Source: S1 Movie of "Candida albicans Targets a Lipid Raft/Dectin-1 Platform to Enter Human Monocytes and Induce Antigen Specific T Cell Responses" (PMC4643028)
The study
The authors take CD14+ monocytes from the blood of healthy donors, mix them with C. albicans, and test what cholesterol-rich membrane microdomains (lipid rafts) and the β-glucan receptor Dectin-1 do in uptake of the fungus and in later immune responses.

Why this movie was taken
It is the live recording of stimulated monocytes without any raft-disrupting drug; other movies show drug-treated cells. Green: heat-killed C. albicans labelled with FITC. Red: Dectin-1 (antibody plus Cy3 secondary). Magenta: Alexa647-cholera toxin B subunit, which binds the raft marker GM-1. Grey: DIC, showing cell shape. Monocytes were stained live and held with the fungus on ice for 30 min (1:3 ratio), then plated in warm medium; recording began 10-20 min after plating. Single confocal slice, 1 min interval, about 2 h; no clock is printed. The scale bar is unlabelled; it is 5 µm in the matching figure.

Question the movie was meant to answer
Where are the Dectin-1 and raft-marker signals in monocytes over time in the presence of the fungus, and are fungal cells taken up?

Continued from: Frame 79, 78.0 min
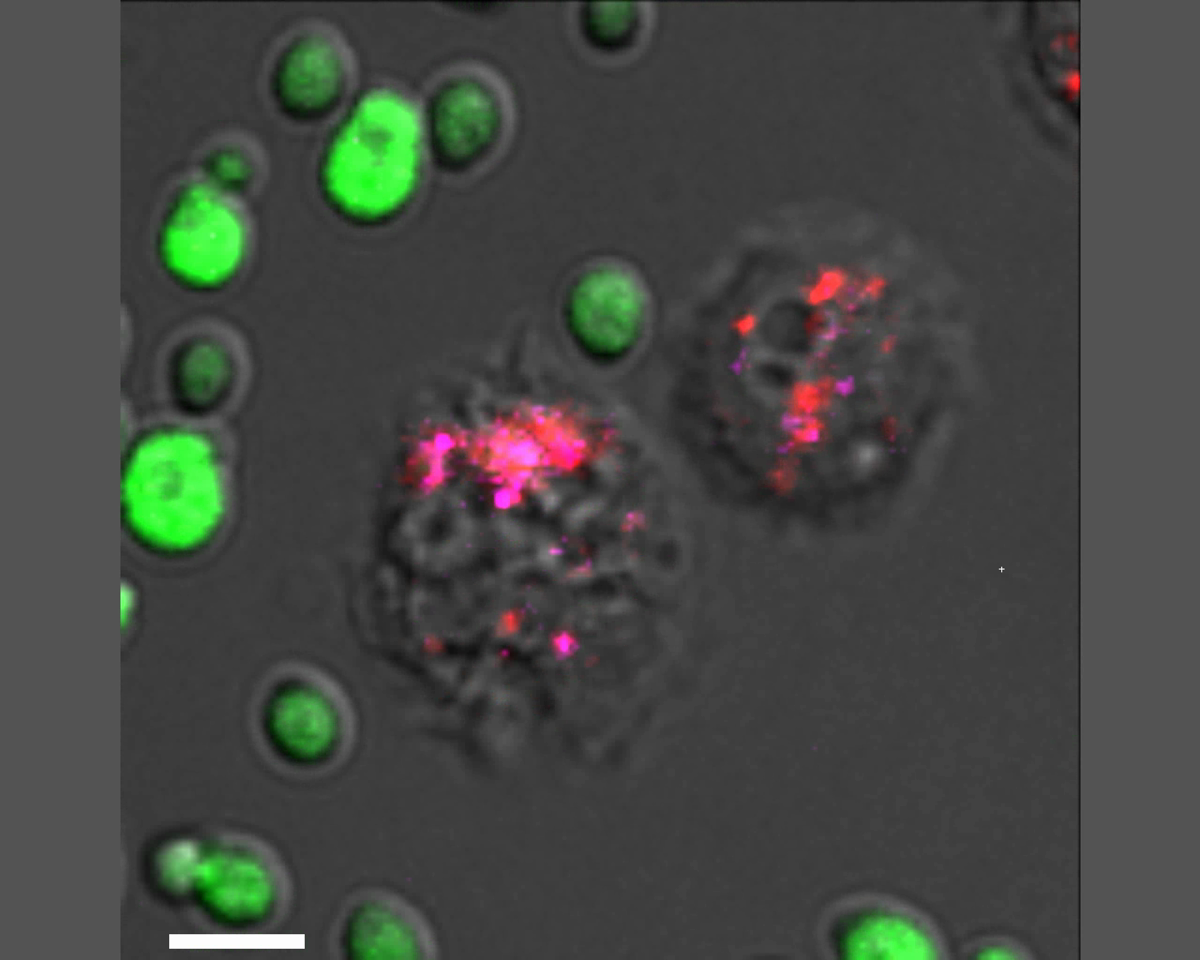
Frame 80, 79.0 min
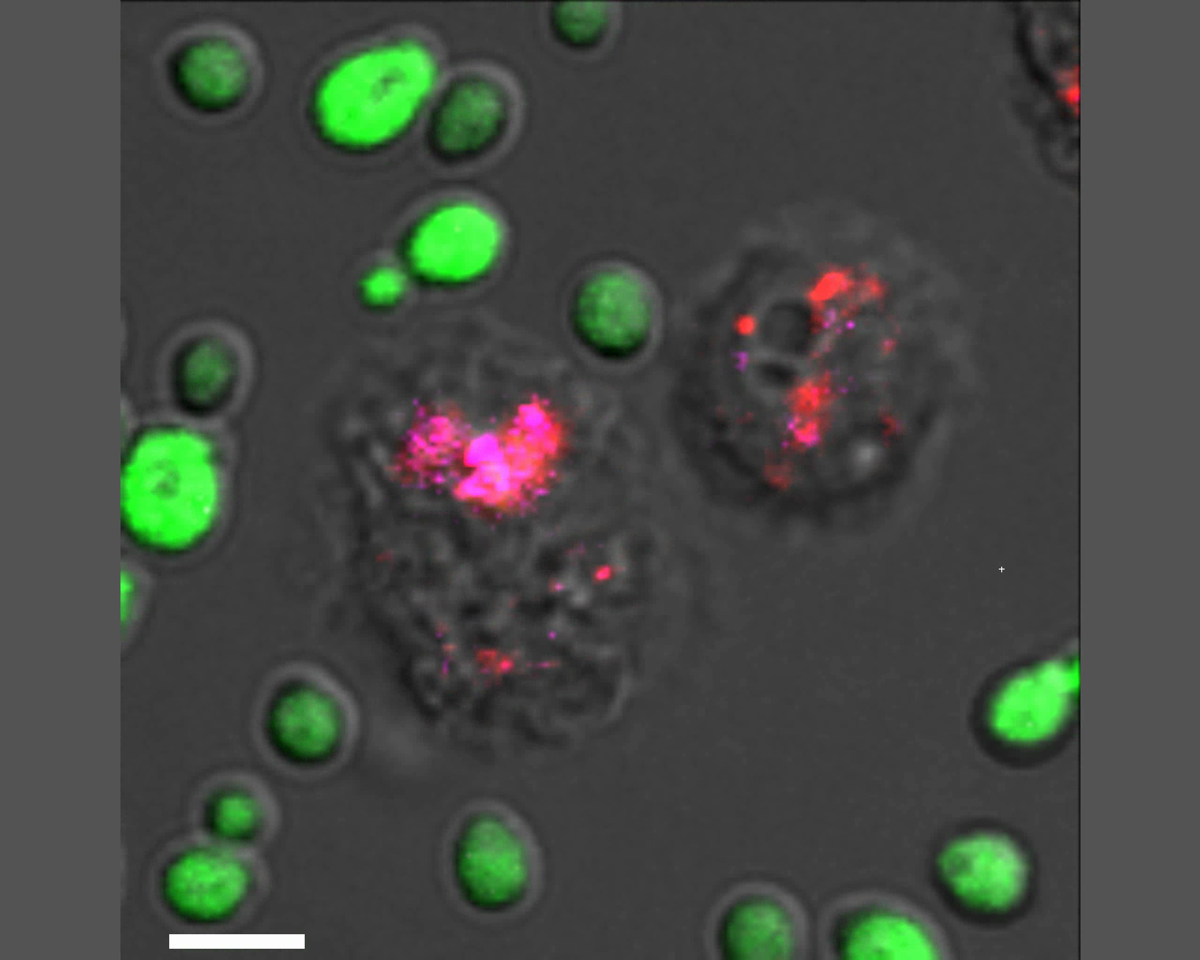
The central monocyte is reorganising membrane at both capture sites while spreading a new thin lamella. Its main Dectin-1/GM-1 assembly tilts so that the neighbour-facing end swings outward, again fitting a whole phagosome turning, perhaps as the cytoskeleton pulls on it. The second site shows a speckled disc again, 2–3 µm across, the size of the yeast taken in there, which supports marker-coated phagosome membrane even though bleached FITC can no longer report its contents.

GM-1 now forms a larger, bright patch on the main assembly's side facing the disc. The earlier inner-edge spot is no longer separate, so a labelled endosome may have docked or fused; raft coalescence or a change of focal plane could look the same.

The new lamella replaces pointed protrusions, while folds on the opposite side are drawn in, consistent with redirected actin. A budding pair has drifted to within 1–2 µm of it, without contact or a cup. The yeast between the monocytes barely moves, but distant yeasts are equally still, so this does not show tethering. The neighbour is essentially unchanged.

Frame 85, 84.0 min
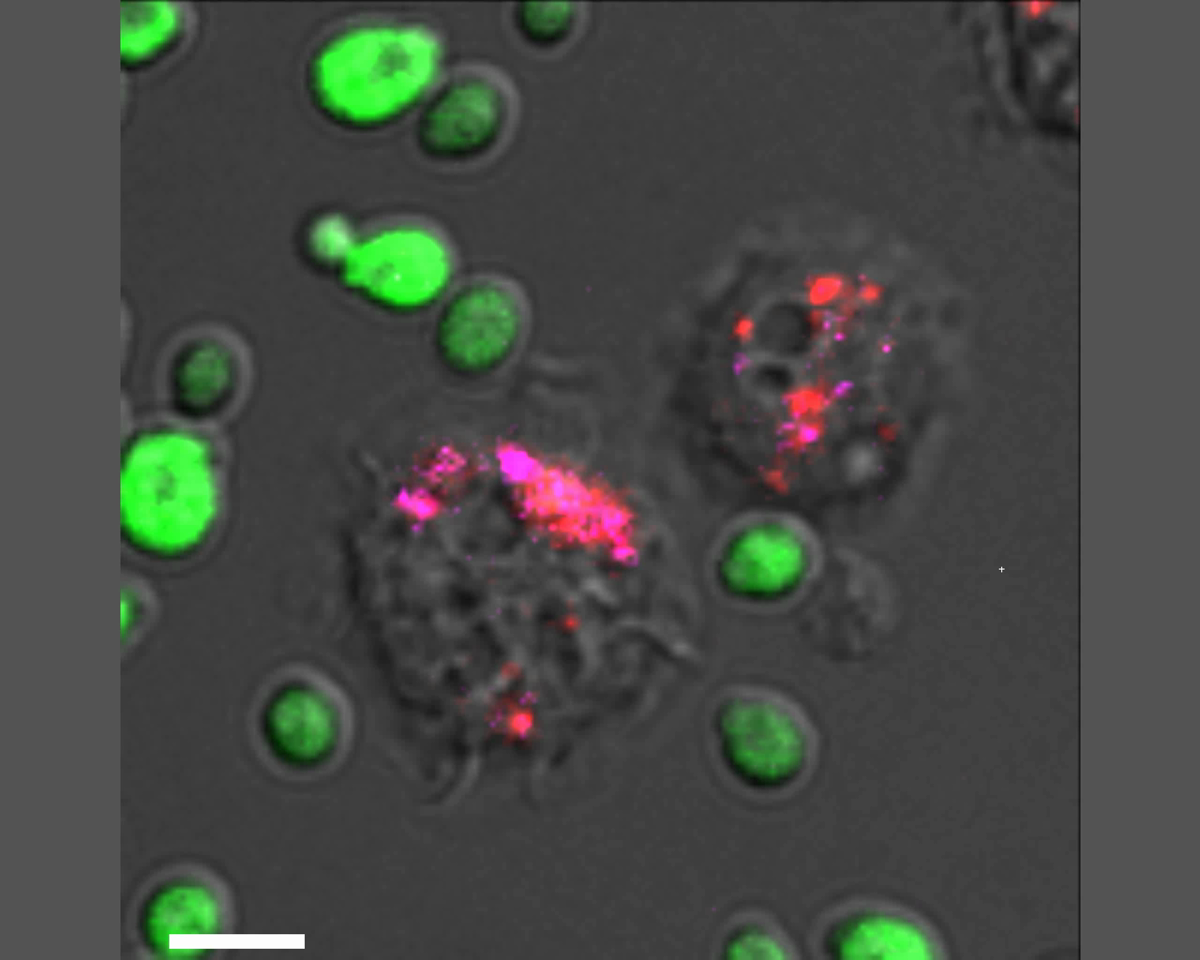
The central monocyte keeps both capture-site assemblies but changes how GM-1 is distributed around them. From 81 to 82 minutes, a bright GM-1 focus sits on the main assembly's end nearest the cell centre, while the neighbour-facing end is richer in Dectin-1. The focus fades at 83, and at 84 GM-1 is brightest at the end beside the second site, with the long axis now tilted the other way. Whole-structure turning could still contribute, but my picture of a focus held at the neighbour-facing end no longer fits; GM-1 probably redistributes as well. The second site's disc breaks into loose patches at 84. As a stiff yeast cannot fall apart this quickly, its coat has probably become uneven or the slice now crosses it differently.

The cell extends ruffles toward the budding pair but pulls back without capturing it, leaving thin processes that may be retraction fibres. The yeast between the monocytes drifts off, so it was not tethered. Another drifts to the neighbour's edge without a cup forming, while that cell's Dectin-1 patches stay nearly fixed.

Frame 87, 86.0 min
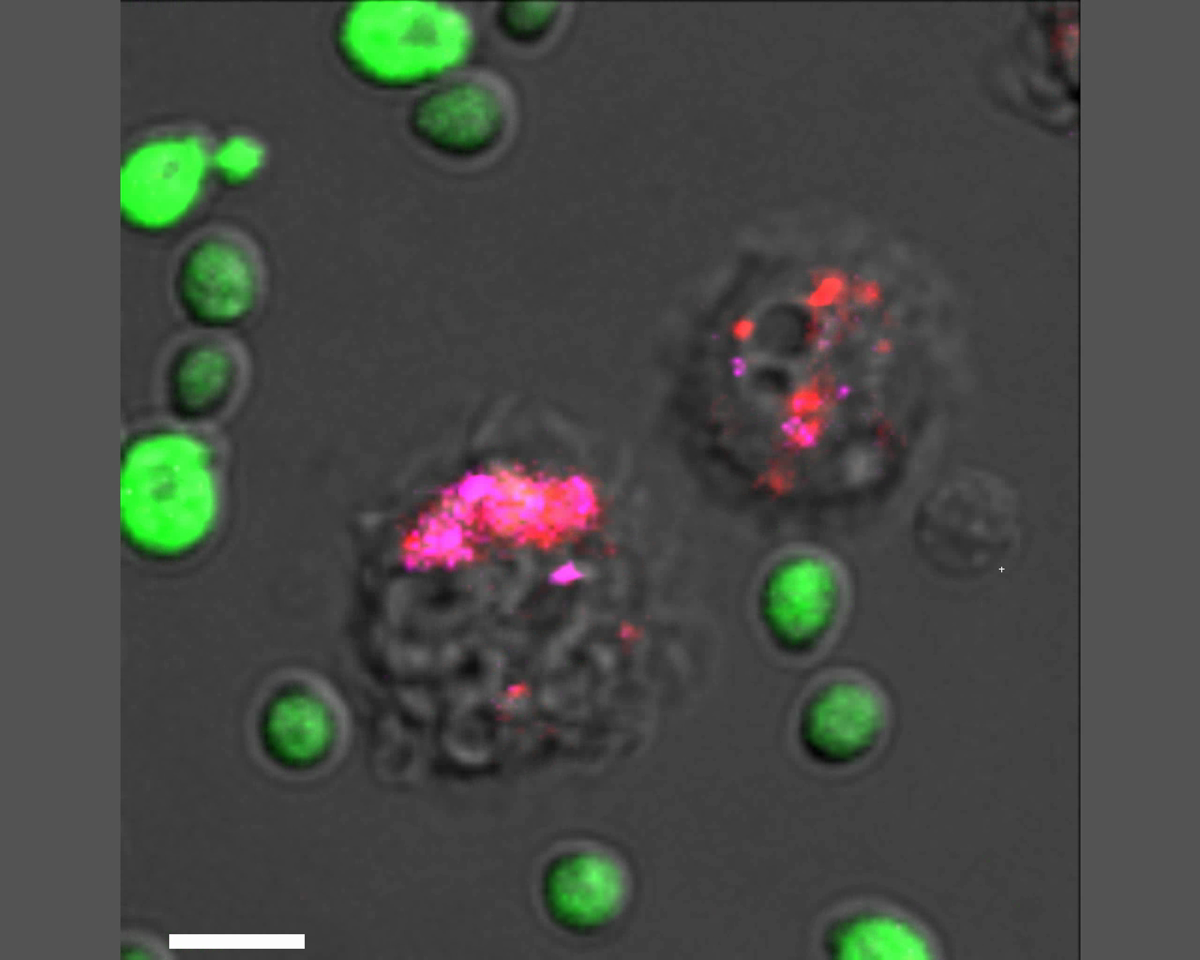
The central monocyte brings its two capture-site assemblies together. The gap of about 1 µm between them closes by 85 minutes, and by 86 they form one continuous, arched Dectin-1/GM-1 band about 7 µm long. Because the total span shortens as the main assembly levels out, the structures probably moved closer, through transport along the cytoskeleton or contraction of the cell, which draws in its pointed processes at the same time. This could be two phagosomes pressed together; membrane fusion cannot be judged from one slice, and a focus shift could contribute.

The second site's loose patches become dense and bright again, so their break-up at 84 was not lasting dispersal. At 86 a compact GM-1 spot with little Dectin-1 lies just inside the band, possibly a toxin-labelled endosome leaving or arriving.

The budding pair and its companion yeast drift away uncaptured. A yeast touches the neighbour's edge at 85 but is clear of it by 86, without Dectin-1 gathering there: brief contact is not enough for uptake.

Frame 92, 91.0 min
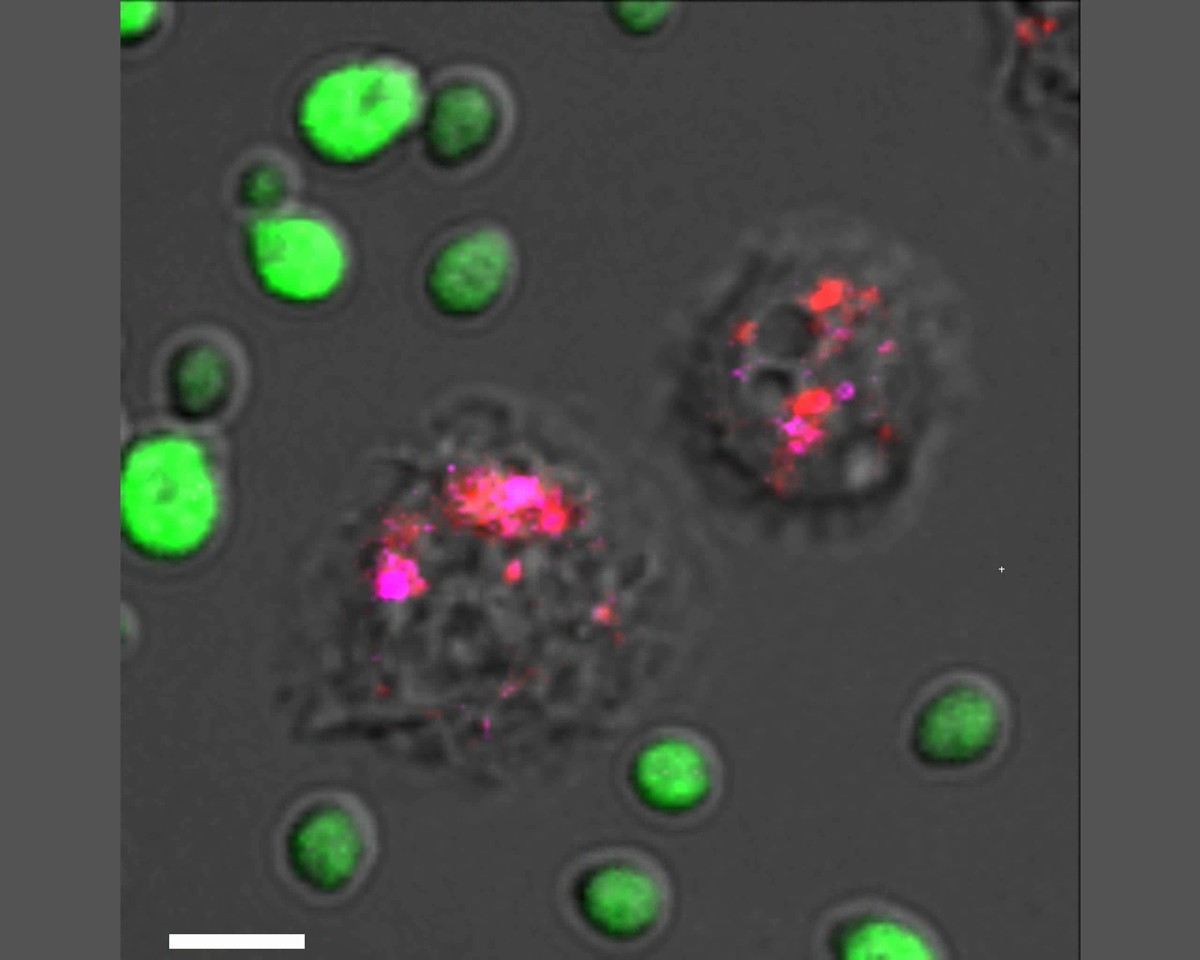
The central monocyte keeps its two capture-site assemblies as separate structures. The joined band splits within a minute, presses together again at 88–89 minutes, then opens by 91. The closure I described at 86 was therefore contact or overlap rather than lasting fusion, fitting two stiff-walled phagosomes jostled by the cytoskeleton. FITC cannot confirm their contents, because even a free yeast that stays put has by now lost about nine-tenths of its signal to bleaching.

GM-1 condenses at the second site, from speckles at 87 minutes to a compact focus that persists from 88 and moves inward along the cell's side, leaving Dectin-1 mostly as a fringe. Raft coalescence or arrival of a toxin-labelled vesicle could explain this; the inner spot seen at 86 vanishes by 87, but no transfer is visible. The neighbour's patches and vacuoles stay steady, so a whole-field focus shift is an unlikely cause.

A mixed cluster on the far side lasts only about a minute at 90, with no yeast touching it. The central cell then spreads a broad, ruffled margin, but neither monocyte captures the yeasts drifting past.

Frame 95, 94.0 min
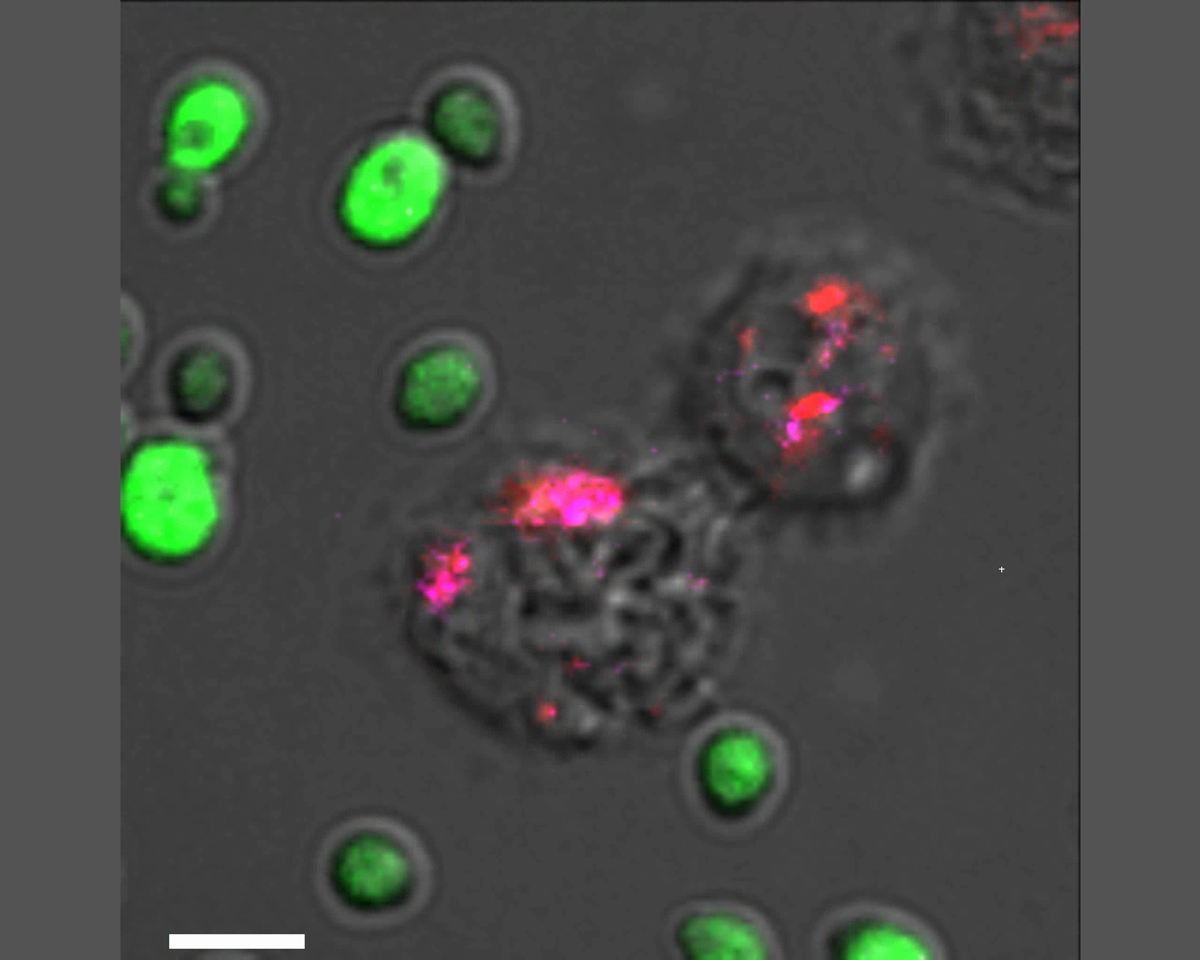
The central monocyte reaches its neighbour and shifts its body toward it. It extends a thin process to the neighbour's edge at 92 minutes, replaces this with a broad lamella by 93, and by 94 is more compact, with its ruffled side against the neighbour. Both capture-site assemblies travel about 2 µm the same way, so the cell probably adhered and pulled its contents forward by actomyosin contraction. The neighbour stays put with its Dectin-1 patches nearly fixed, and neither marker gathers at the contact, which suggests cell–cell adhesion rather than fungal recognition.

GM-1 loses its compact foci at both sites, becoming mottled among Dectin-1 by 93–94 minutes. The second site's persistent focus was therefore temporary. Near-simultaneous loss could reflect raft redistribution, but this cell changing height or tilting in the slice is equally plausible.

A third monocyte, until now glimpsed at the edge of the field, extends further into view carrying Dectin-1 patches. Free yeasts drift close to the central cell, one almost at its margin, but none is engulfed.

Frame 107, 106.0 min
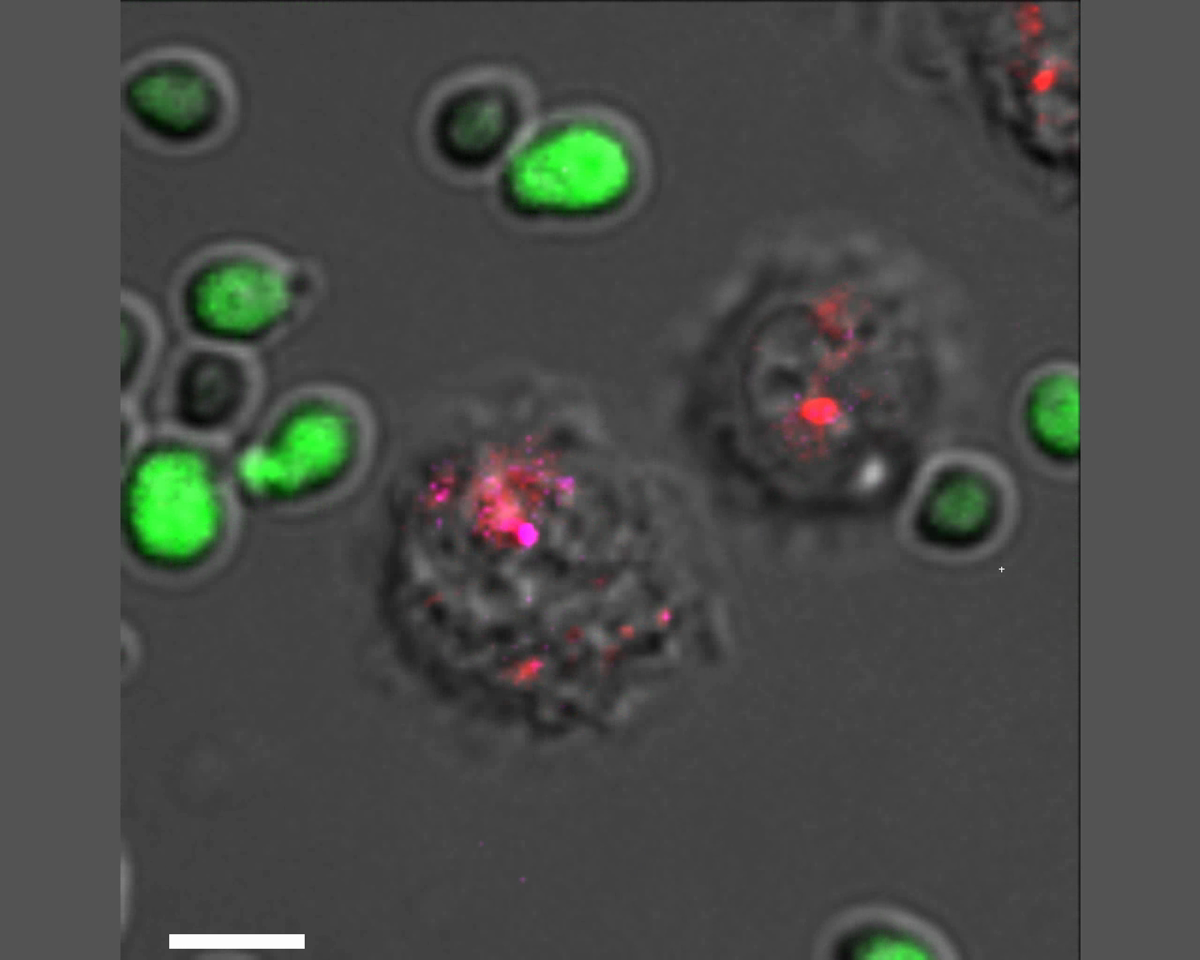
The central monocyte's two capture-site assemblies come together while their marker signal falls and flickers. They form a continuous arch about 6 µm long at 96–98 minutes, part at 100, then rejoin, and by 103–104 they are one shorter, loose cluster. At 105 this is a bright, compact, yeast-sized mass rich in GM-1; at 106 it is speckled again, with scattered puncta around it. Reversal within a minute argues against phagosome membrane breaking up and favours a structure that moves in and out of the slice as the cell changes height.

The wider decline is not specific to this cell. The neighbour's Dectin-1 signal falls by more than half and its GM-1 almost disappears between 91 and 106 minutes, while free yeasts gain broader halos, so a drift in focus, with bleaching, accounts for much of it. GM-1 is weakest at 100–102 minutes, then appears as a compact, Dectin-1-poor spot about 1 µm wide on the assembly's inner side at 104–106, which suggests a sorted, toxin-labelled endosome.

The central cell's contact with its neighbour proves transient: it withdraws, throws large folds on the opposite side at 102, and reaches back only briefly at 104. A budding pair comes within 1–2 µm without capture. A yeast now abuts the neighbour, without Dectin-1 gathering there.

